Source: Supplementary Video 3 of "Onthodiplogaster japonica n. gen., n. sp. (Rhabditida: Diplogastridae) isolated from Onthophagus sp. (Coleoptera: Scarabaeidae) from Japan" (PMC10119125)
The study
The authors describe a new nematode isolated from a dung beetle. They document its morphology and phylogenetic position, and place cultured animals with different potential foods (bacteria, another nematode, two fungi) to examine feeding behaviour.

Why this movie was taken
It belongs to the fungal part of the feeding tests. By file number and supplementary legend, it shows a small adult male with mycelia of Botrytis cinerea; a companion movie shows a juvenile with a Mucorales fungus, and no label in the frames separates the two, so the match rests on numbering. Nematodes were reared on E. coli OP50, rinsed in water and inoculated onto fungus on 2% malt extract agar; some bacteria were carried over. Light microscopy, single panel, no fluorescent marker or stain stated. The thin filaments are fungal hyphae; the much wider body is the nematode. No printed clock or scale bar; frame interval not stated.

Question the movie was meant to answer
How does the nematode behave towards the fungal hyphae, and what, if anything, happens at its mouth (stoma), in its pharynx and in the hyphae it contacts?

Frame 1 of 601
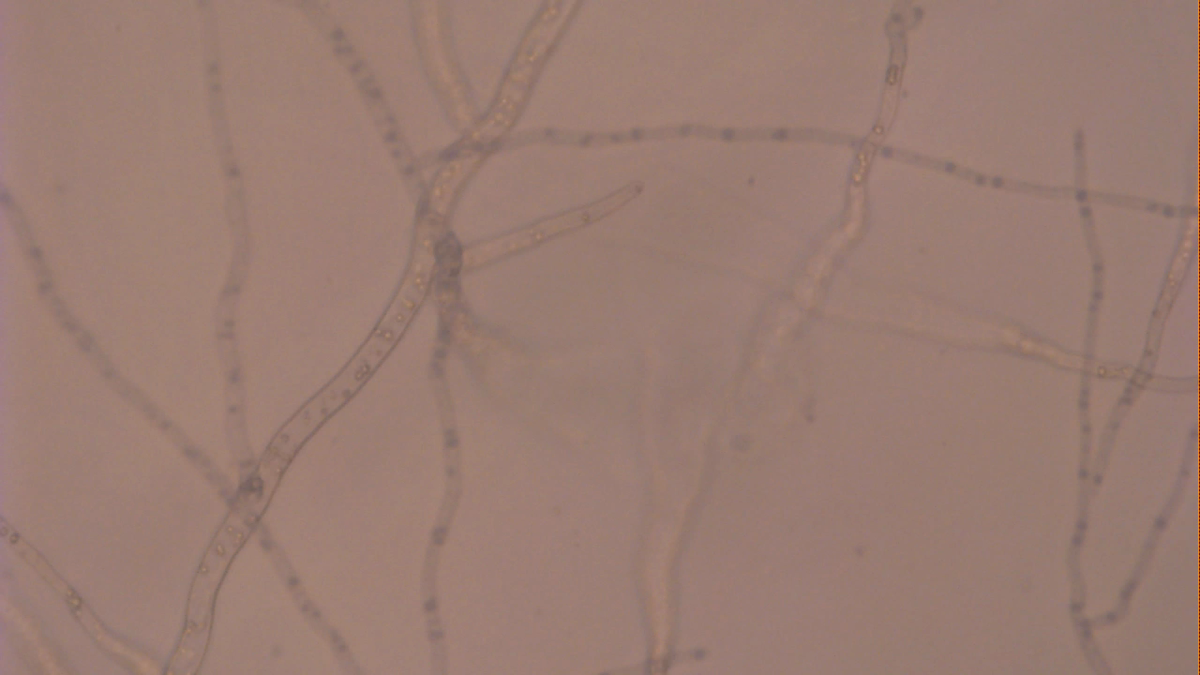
The fungus has the field to itself: its mycelium is an open network of branching, walled tubes, and no nematode is in view yet. A hypha normally grows at its tip, held firm by turgor behind a chitin-glucan wall, while cytoplasm, organelles and reserves move along the tube. Here a broad hypha is packed with refractile granules, probably lipid droplets or small vacuoles, and thinner hyphae carry similar bodies at wider spacing. A short side branch ends freely beside a dense junction. The walls look continuous and the contents retained, so this is an undamaged baseline, though several filaments lie at other depths and cannot be judged. I cannot resolve cross-walls well enough to confirm septate Botrytis over a Mucorales fungus.

The animal to come is a diplogastrid, a family whose stoma often carries movable teeth. In relatives, muscles of the anterior pharynx work the teeth and draw in food, and the grinder-less basal bulb passes it to the intestine. To feed on this fungus, the male would have to breach a wall and suck out cytoplasm, or swallow fragments. The test is whether he bites and pumps at hyphae, draining their granules, or merely pushes past them, perhaps grazing carried-over bacteria.

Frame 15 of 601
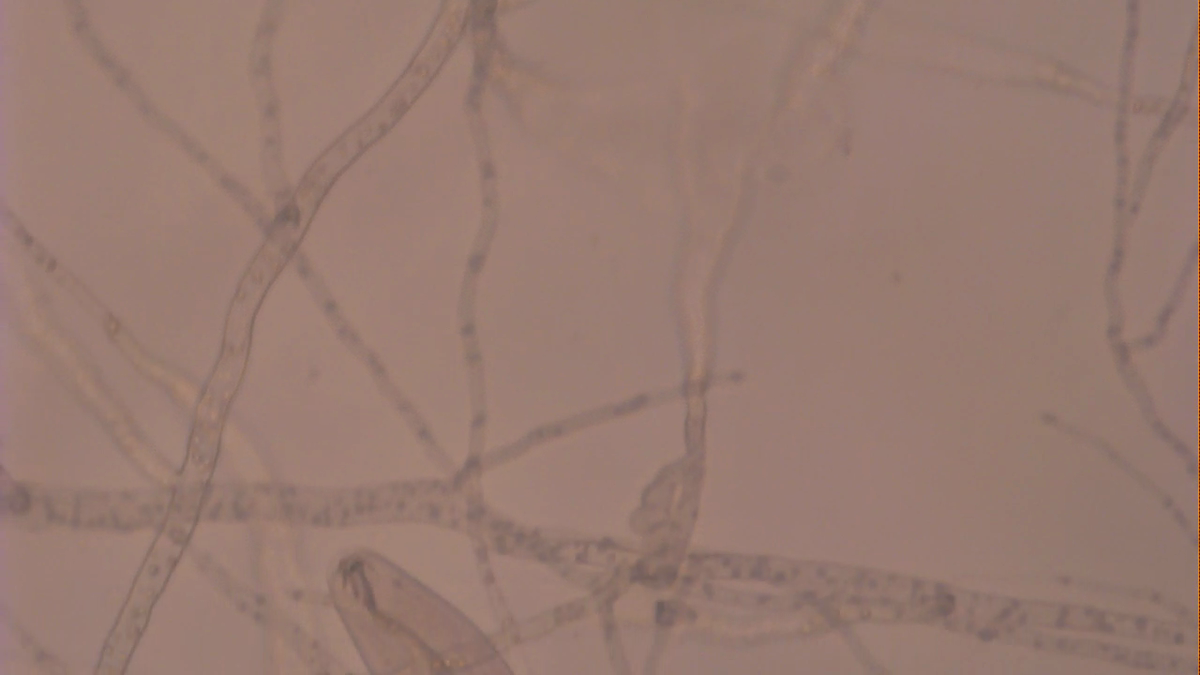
The male's head is now among the hyphae, but he has not visibly started feeding. The observer moved the field to him: between his first appearance and now, his head keeps the same position relative to the nearest hyphal junction, so I cannot count this as crawling. At his blunt anterior end, dark, thickened lines mark the cuticle-lined stoma, and a line running back from it is probably the pharyngeal lumen. In diplogastrids such dark pieces can be teeth as well as stoma walls, but I cannot separate the two here or see them move.

His mouth lies just short of a very broad hypha crowded with granules, which probably supplies cytoplasm to the thinner branches. That hypha still has its contents and its outline is unbroken. It is softer in focus than the head, so it may lie at another depth. A lobed outgrowth sits at a neighbouring junction, perhaps a compact branch cluster; nothing links it to the nematode.

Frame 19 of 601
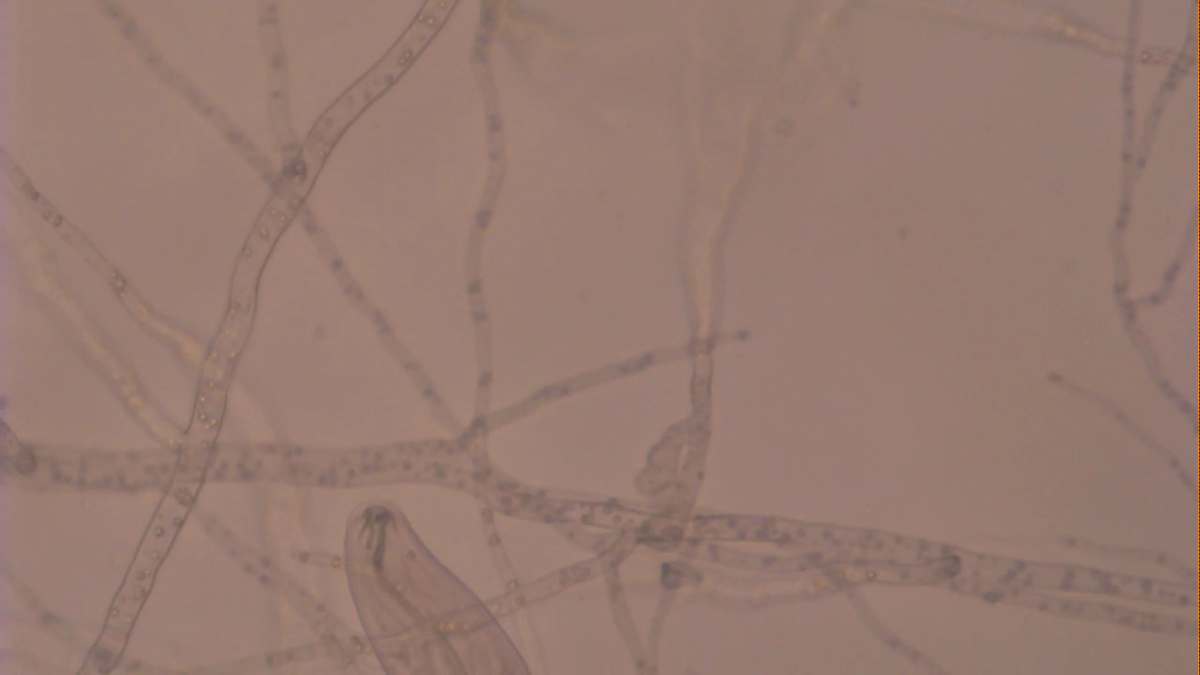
The male is swinging his head, not yet biting. Measured against the hyphal junction, which cancels the drift of the field, his tip shifts slightly toward the junction while the neck behind it moves the other way. His mouth therefore turns from an oblique heading to face the broad hypha more squarely, with a narrow gap remaining. In nematodes, body-wall muscle contracting on one side while the other relaxes bends the head like this, and the lips carry sensory endings, so he is probably sampling his surroundings.

The dark stoma lining now looks more symmetrical, with strands spreading backward at either side, but the turn and sharper focus could explain that without any tooth movement. I see no pharyngeal pumping.

A thinner hypha crosses his body behind the mouth without visibly bending, so it probably lies above or below him. The broad hypha keeps its granules and outline: no sign of a breach.

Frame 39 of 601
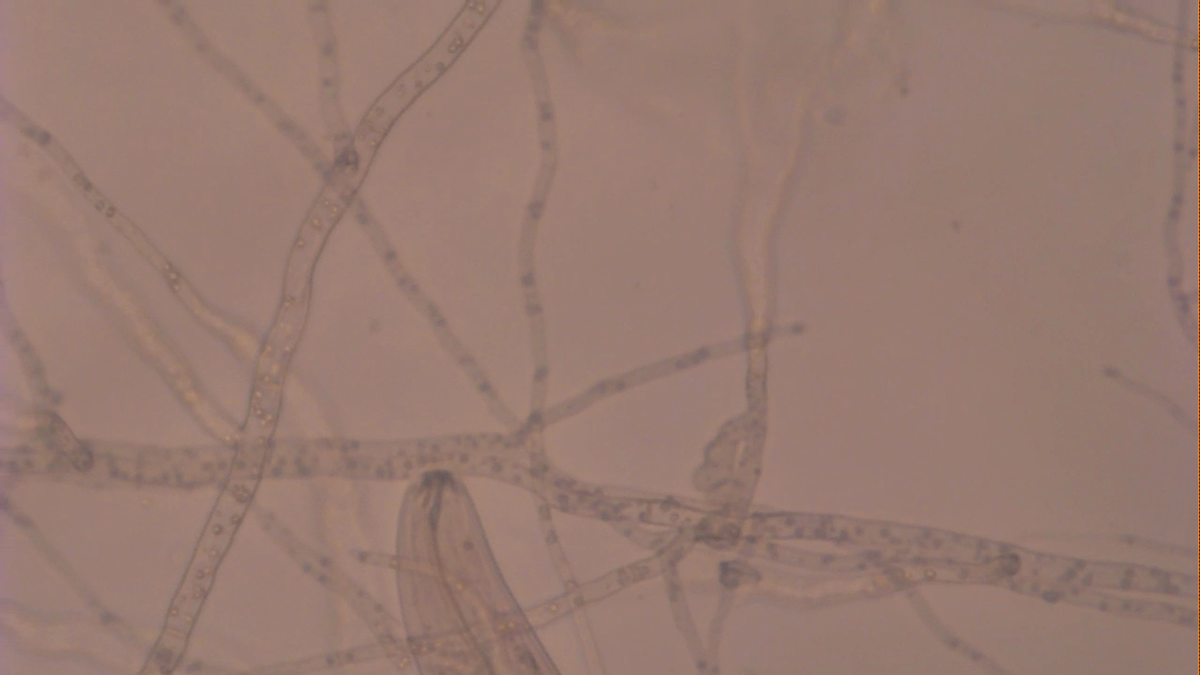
The male has moved forward, closing the gap to the broad hypha, and his lips now meet its near wall, at least in projection. Measured from the hyphal junction, the mouth advances over the first part of the interval, then stays at the wall with little further progress. The neck keeps swinging away from the junction, bringing head and body more nearly into line behind the mouth. Body-wall muscle probably drives both the push and the turn, and touch or chemical cues at the lips may have made him stop, though the hypha could simply be blocking him.

Contact is not yet feeding. The hypha shows no clear dent or bend, so he is either pressing lightly or lying at a slightly different depth. Its wall looks continuous and its granules neither stream toward the mouth nor thin out. The dark stoma lining sits compactly behind the lips, with strands running backward, but I cannot make out a tooth stroke, an opening pharyngeal lumen or swallowed material.

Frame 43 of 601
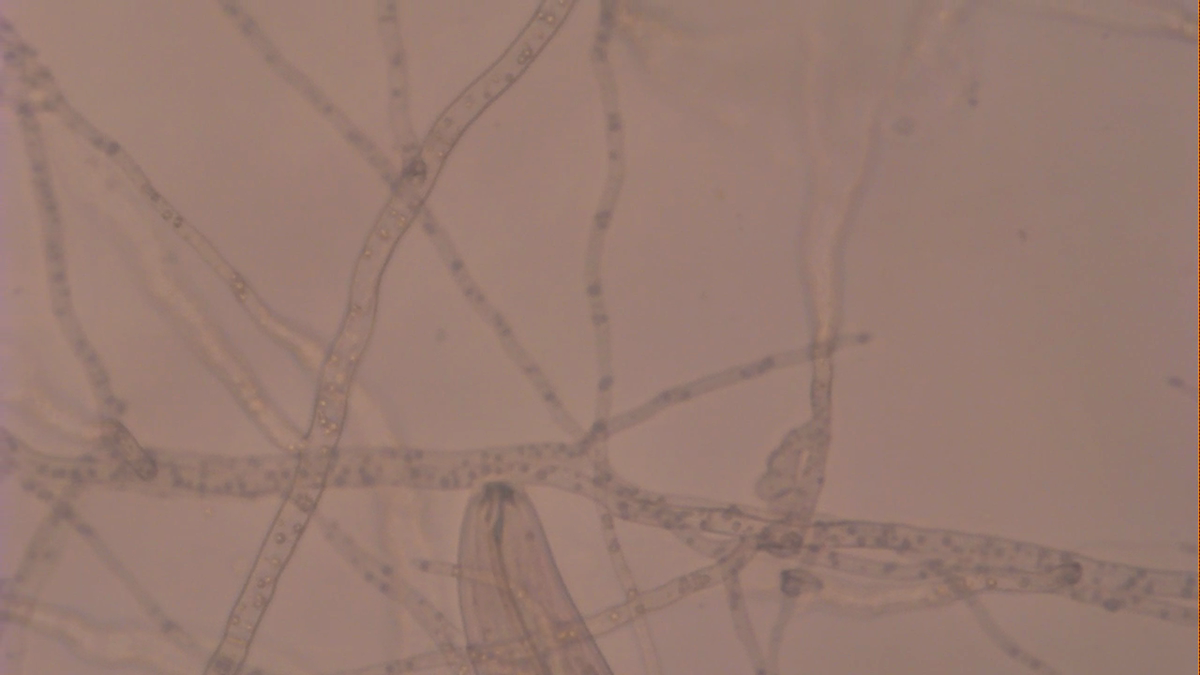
The male gives the first hint that he has breached the hypha: as his lips ease back slightly, some of its contents shift toward his mouth. A large granule and its small neighbour on the junction side move together toward his lips by about a quarter of his head's width, in one abrupt step. Granules in the strand along the upper edge do not move, so this is not drift. Pressing alone should push contents away from the mouth, not toward it. A small puncture that lets turgor drive cytoplasm out fits better, perhaps helped by pharyngeal suction, but with a single step and no visible hole I hold it as tentative.

The head itself stays at the site, neither crawling nor leaving. As the lips ease back, a small dark spot inside the head, beside the stoma, slides forward along the body axis toward the lip rim. Head roll or focus would hardly slide it along the axis, so this probably reflects a push being released by the muscles of the head or pharynx. The dark stoma rods blur together at the rim, and I cannot make out a tooth.

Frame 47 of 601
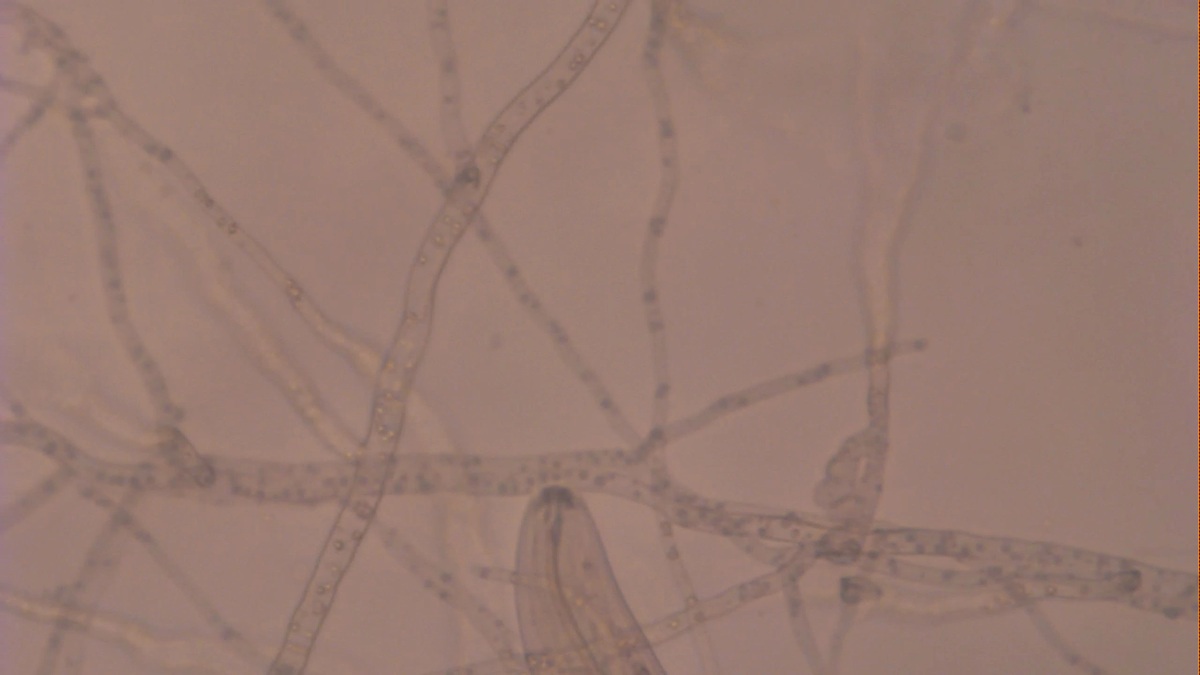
The male presses his lips forward against the broad hypha again, without crawling. His mouth keeps its place along the hypha, but the lip rim advances a little into the wall while the dark spot inside his head slides backward by about a quarter of the head's width. This reverses the release just before it, so he has begun a push-and-release cycle at one site. That is more than a worm blocked by a stiff tube would show, and it fits repeated work on the wall by the muscles of the head and pharynx.

The granules that stepped toward his mouth keep their new position and do not flow on. The leak, if there is one, has either paused or needs the next stroke to move more. The hypha keeps its outline, and granules are still present on both sides of his lips. The dark rim looks more domed, but I cannot see a separate tooth or the wall giving way.

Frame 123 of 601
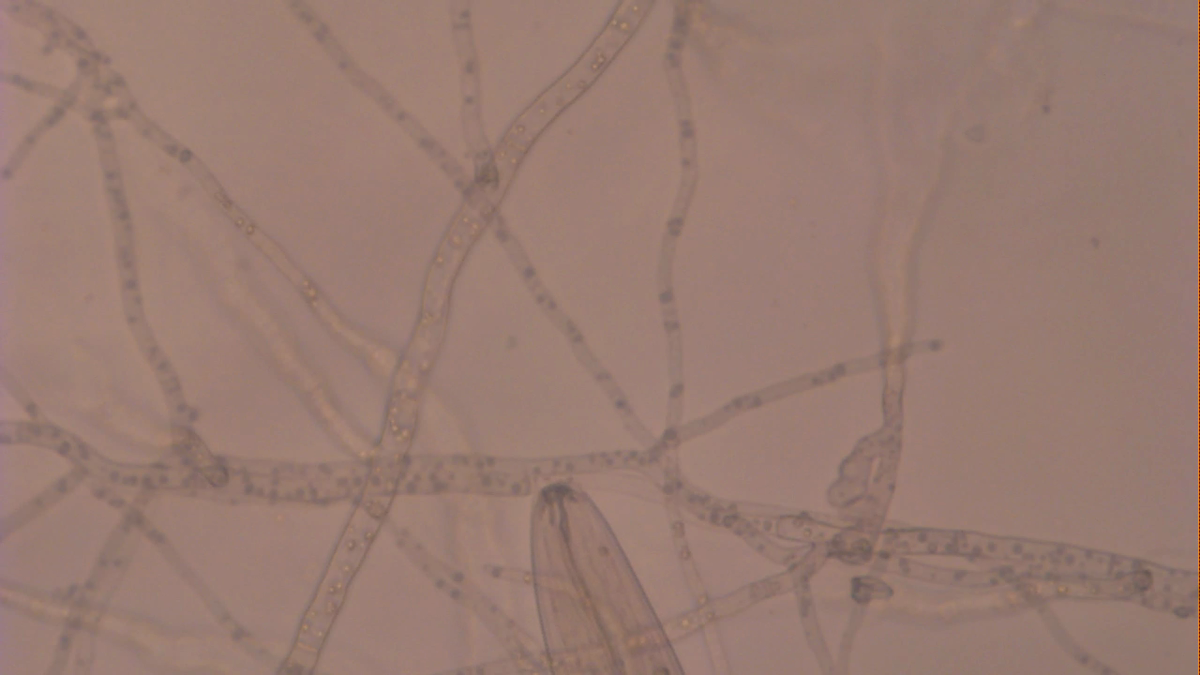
The male has almost certainly punctured the hypha, and its contents run to his mouth. Granules on the junction side move toward his lips in bursts, pile up against them on both sides and vanish there. Later a large dark granule and then small ones enter from the junction end, cross the emptied segment toward his mouth and also disappear. The segment is therefore swept clear from the junction toward the lips, until only faint walls remain. Granules in the strand along the upper edge never move, so that strand is a separate, intact tube and focus is not the cause.

Turgor would drive cytoplasm out through a hole, and pharyngeal suction could add to it. I see no spilled granules around his lips, which favours uptake over leakage, but I cannot follow a granule inside the head.

His head works in a cycle for much of the hold: the lips push into the wall while the inner spot slides back, then both reverse, roughly every 6–12 frames. Individual teeth stay unresolved. On the far side of his mouth, granules stop at a cross-wall that was already faintly visible before contact, and the compartment beyond it stays full. This strongly favours a septate fungus such as Botrytis. Late on, his tip tilts away from the junction, toward that cross-wall.

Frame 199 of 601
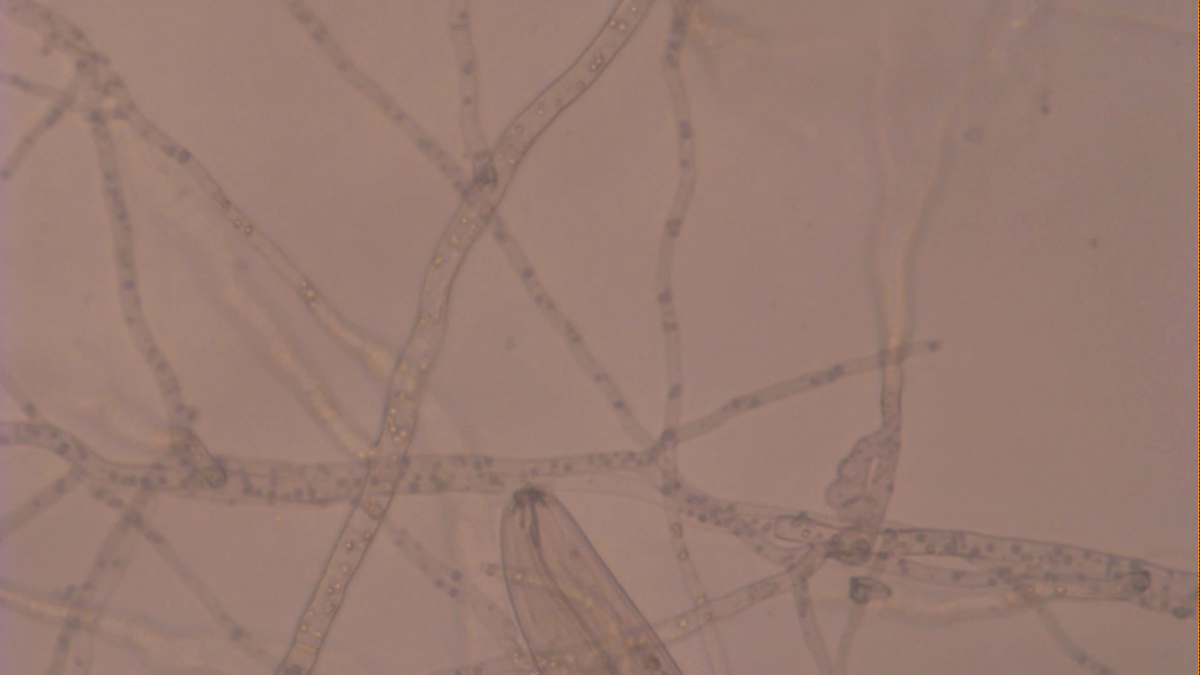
The male moves along the hypha to the next compartment and, late in this interval, breaches it too. He first returns briefly to the drained side, then pulls back and bends his neck sharply away from the junction. He straightens, touches the hypha at the cross-wall, backs off a little and settles his lips there, more than half a head's width farther along than in the first hold. This release, turn and new hold is probably a local search, perhaps guided by touch or leaked cytoplasm.

With his head away, the boundary is plain: a transverse wall crosses the hypha, with granules up to it on one side and an empty tube on the other. The drained segment does not refill. A closed cross-wall protecting its neighbour explains this, as plugged septal pores do in wounded ascomycete hyphae (PMC5745230).

During the last hold, a granule lying against the cross-wall disappears at his lips, and those behind it begin to move toward his mouth. The upper strand does not move, so this is flow rather than drift. The compartment is still mostly full, so emptying has only begun. The dark stoma rods thicken as he presses, but no single tooth stroke is resolved.

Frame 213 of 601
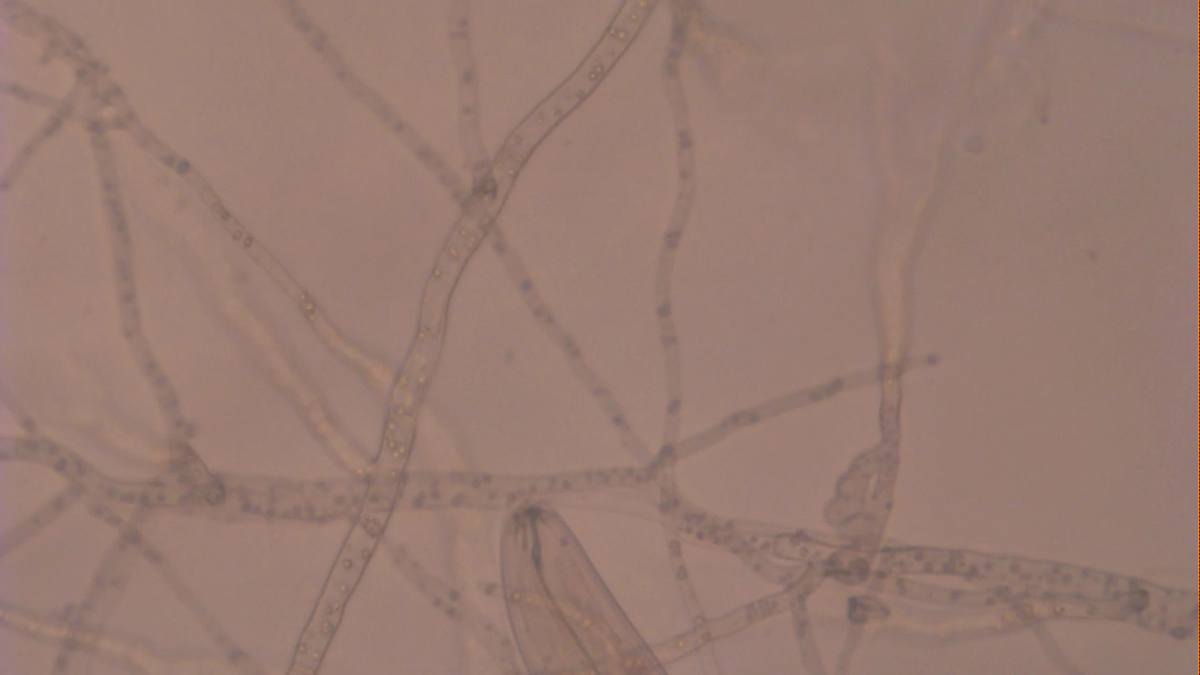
The male goes on drawing contents out of the second compartment. His lips stay at the cross-wall, and granules in the compartment move toward him, slowly at first and then in one larger step, after which they pause. Fewer remain near his mouth at the end than at the start. The strand along the upper edge, in similar focus, keeps every granule in place, so the change is real outflow rather than drift or blur. Turgor in this newly opened compartment probably supplies much of the push, with suction possibly adding the steps.

He is not crawling: his mouth keeps its distance from the hyphal junction while the whole field slides late in the interval. Inside his head, the dark spot beside the stoma sits well back through most of the hold, slides forward toward the lips briefly, then returns. That is the same push-and-release seen during the first drainage. The dark midline varies with it, so the stoma and anterior pharynx are probably active. I cannot see granules pass along the pharynx. The first segment remains as faint walls.

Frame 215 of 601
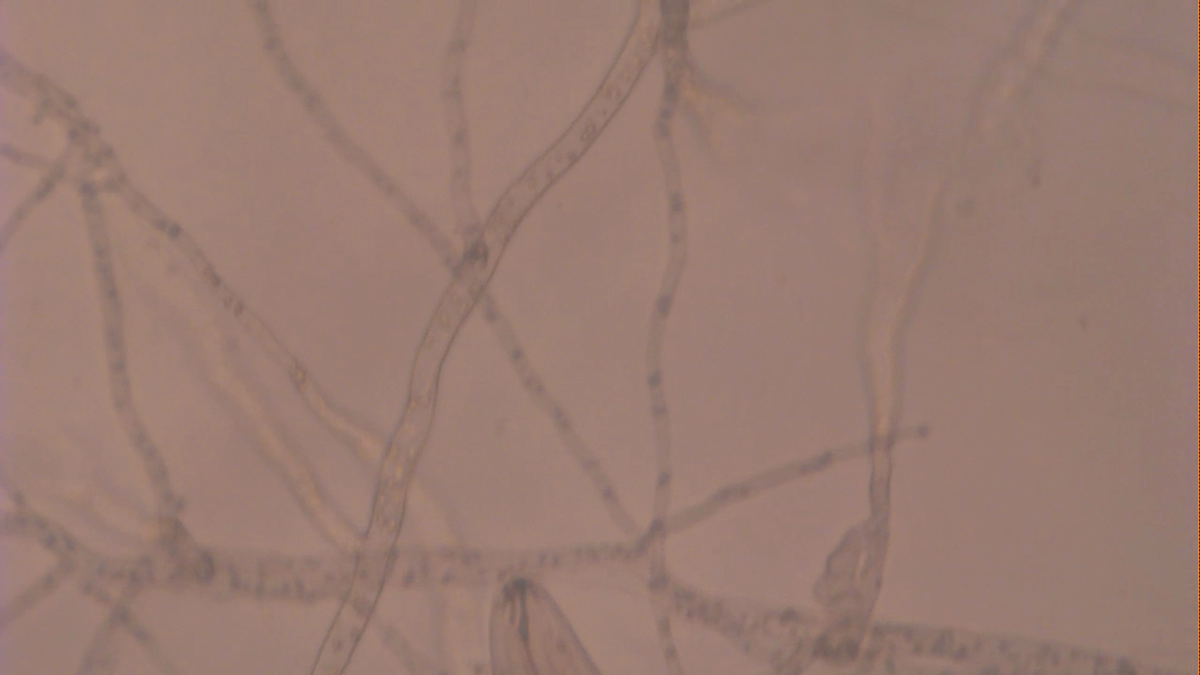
The male is still holding his lips at the cross-wall, and nothing in his feeding visibly changes in this very short interval. The whole field slides quickly, but his mouth stays at nearly the same distance from the hyphal junction and his neck keeps its line, so he neither crawls nor pulls away.

The few granules left in the compartment near his mouth keep their positions, so outflow is paused or too slow to see here. Such pauses are expected if cytoplasm leaves in steps, for example with each pharyngeal stroke or each time a granule frees the opening. Granules also look fainter in the broad crossing hypha, which he is not touching, so the general fading comes from the slide and a focus shift rather than from new loss. The dark strands behind his lips persist, but the smear hides any stroke.

